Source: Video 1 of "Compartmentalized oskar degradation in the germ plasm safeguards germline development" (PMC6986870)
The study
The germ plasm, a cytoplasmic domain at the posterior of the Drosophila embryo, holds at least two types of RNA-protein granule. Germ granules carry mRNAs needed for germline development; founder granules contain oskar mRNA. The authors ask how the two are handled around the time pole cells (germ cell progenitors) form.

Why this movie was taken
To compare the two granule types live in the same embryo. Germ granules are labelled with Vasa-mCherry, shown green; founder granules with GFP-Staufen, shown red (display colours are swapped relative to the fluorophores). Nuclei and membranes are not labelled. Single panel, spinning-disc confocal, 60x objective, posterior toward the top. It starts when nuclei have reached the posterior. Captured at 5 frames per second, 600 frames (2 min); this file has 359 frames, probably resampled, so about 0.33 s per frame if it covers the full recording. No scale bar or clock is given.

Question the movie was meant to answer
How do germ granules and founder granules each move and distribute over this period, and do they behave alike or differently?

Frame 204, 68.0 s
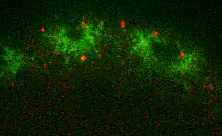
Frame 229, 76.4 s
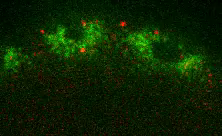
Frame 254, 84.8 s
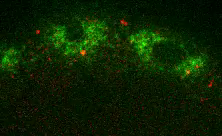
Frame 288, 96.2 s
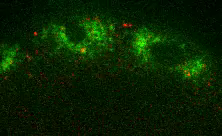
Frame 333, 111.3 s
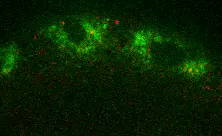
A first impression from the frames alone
Founder granules and Staufen haze appear to occupy the zones between neighbouring nuclear territories. In the frames, once the Vasa pockets are clear, small Staufen puncta and haze recur in the Vasa-poor gaps between foci (left gap at about 61-68, 75, 92-96 and 116 s; beneath the tip at about 62-89 s; beyond the lower right focus through much of the second half). The two sharply outlined pockets look poor in Staufen as well. So there seem to be two kinds of Vasa-poor space: smooth-edged pockets lacking both markers (probably nuclei), and gaps that hold Staufen. This revises the earlier guess that the zone beneath the tip was a nucleus. Inference: founder granules may be left behind, or moved toward microtubule plus ends, where neighbouring asters meet. The notes called them simply scattered or cortical.

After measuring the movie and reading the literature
Founder granules stay put as germ granules leave
In one fly embryo, germ granules left three spaces between clusters around incoming nuclei while the Staufen-marked founder granules there stayed at about the same level, so they are present in those spaces but do not prefer them, as the source paper's 'uniformly distributed' already implies.

What cannot be tested comes first. This is one embryo, with no second movie, no nuclear label and no microtubule label. My test of directed motion failed its control, so no mechanism is shown.

When nuclei reach the posterior pole, germ granules gather around them. The first reader saw founder granules, marked by Staufen, in the spaces between gatherings and proposed that they occupy, or are sent to, the borders between nuclei.

The sighting is right. Staufen puncta lie in 3 of 3 gaps and are lost from 2 of 2 smooth pockets, which are probably nuclei. Puncta in the gaps are about twenty times denser than in deep cytoplasm. The zone beneath the pole tip is therefore cytoplasm, as the reader said. Haze is weaker evidence: in the left gap it merely equals the cytoplasm just below it, and some deep haze is round discs, probably yolk.

The preference is not supported overall. The Vasa foci hold as much haze as the richest gap and more puncta than any gap, and along the cortex Staufen follows Vasa positively, though marginally. There are exceptions: at matched depth the right gap has more bright spots than the foci, and early in the movie bright spots are over-represented in the future gap zones.

The time course suggests retention. Vasa falls in 3 of 3 gaps, while the relative level of Staufen haze there stays within about ten per cent; Staufen spots are in these zones from the start. Delivery to the gaps is unlikely but not excluded, because the brightest spots rise in the right gap and slightly in the tip gap. Staufen spots also become denser in 4 of 4 Vasa foci as the pockets empty. Growing nuclei pushing granules aside would do this, but so could noise and Vasa leak as the red channel bleaches, so it is only a lead.

The source paper already states the main point: founder granules mostly jiggle in place and remain uniformly distributed while germ granules cluster, and dispersal away from nuclei, which it considered, was not seen. Figure 2 uses this movie and plots founder granules between and within the clusters; Figure 3 shows the same contrast in fixed embryos. Figures 4 and 5 and the reporting form add no gap analysis. What remains new is a lateral measurement in one embryo. The finding is ordinary: a correct sighting, an overstated pattern, and a 'left behind' explanation already in print.

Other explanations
1. Delivery to gaps at microtubule plus ends, about 5%. For: brightest spots rise in 2 of 3 gaps (right 1.1 to 4.0, tip 3.0 to 4.0; left 2.7 to 2.7); late Staufen tracks drift outward 0.082+-0.039 px/s; local right-gap excess over foci. Against: at the middle threshold gaps change little (3.5 to 4.0, 5.6 to 6.7, 4.1 to 4.6) while foci rise 4 of 4; Vasa tracked the same way also drifts outward, 0.091+-0.019, so that tracker cannot test transport. The paper raised kinesin dispersal and found no dispersal. 
2. Gaps only LOOK preferred because Vasa has left, about 85% for the preference part. For: pooled foci hold as much Staufen as gaps or more. Against: right-gap local excess at 15-33 px depth. It does not explain away Staufen's presence. 
3. Bleed-through, noise or yolk light, about 5% for gap puncta, a minor share of haze. For: round discs; left-gap haze equal to the band beneath. Against: pockets with Vasa-channel value 36-40 read zero corrected Staufen. 
4. Staufen gathers in Vasa foci, actively or by nuclear displacement, about 20%. For: puncta rise in 4 of 4 foci, pockets empty 2 of 2. Against: total detected spots also rise (32 to 50 per chunk) as red bleaches, so relative noise and residual Vasa leak in the brightest-Vasa zones could produce it.

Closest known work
PMC6986870 (opened; figures 9, 20, 21, 29, 30) is nearest: same movie, same conclusion. What is left as new is only the lateral measurement of gaps, foci and pockets. PMC3330817 (opened): models dynein concentrating germ plasm at spindle poles; no founder granules. PMC8765614 (opened, keyword passages): pole plasm mRNA mislocalisation; no founder granules in those passages. PMC3062663 Lerit and Gavis 2011 (tried, not open): known only by citation. PMC7112953 (abstract only): kinesin-1 and myosin-V act on oskar/Staufen in the oocyte, another stage. Searches 12-17 and 27 found no report of founder granules at inter-nuclear borders; they match titles and abstracts only.

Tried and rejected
Raw red by zone replaced by crosstalk-corrected values. Puncta counted three ways: noise-scaled, fixed number with three crosstalk values, and bleach-scaled at three thresholds per zone; all agree that gap density falls relative to foci, but a fixed number forces losses in one zone to appear elsewhere, and bleach scaling lets noise rise. Radial tracking failed its positive control (no net inward Vasa motion) and is not evidence either way. Positive control for the share measure: it detects Vasa leaving the gaps (0.48 to 0.20).

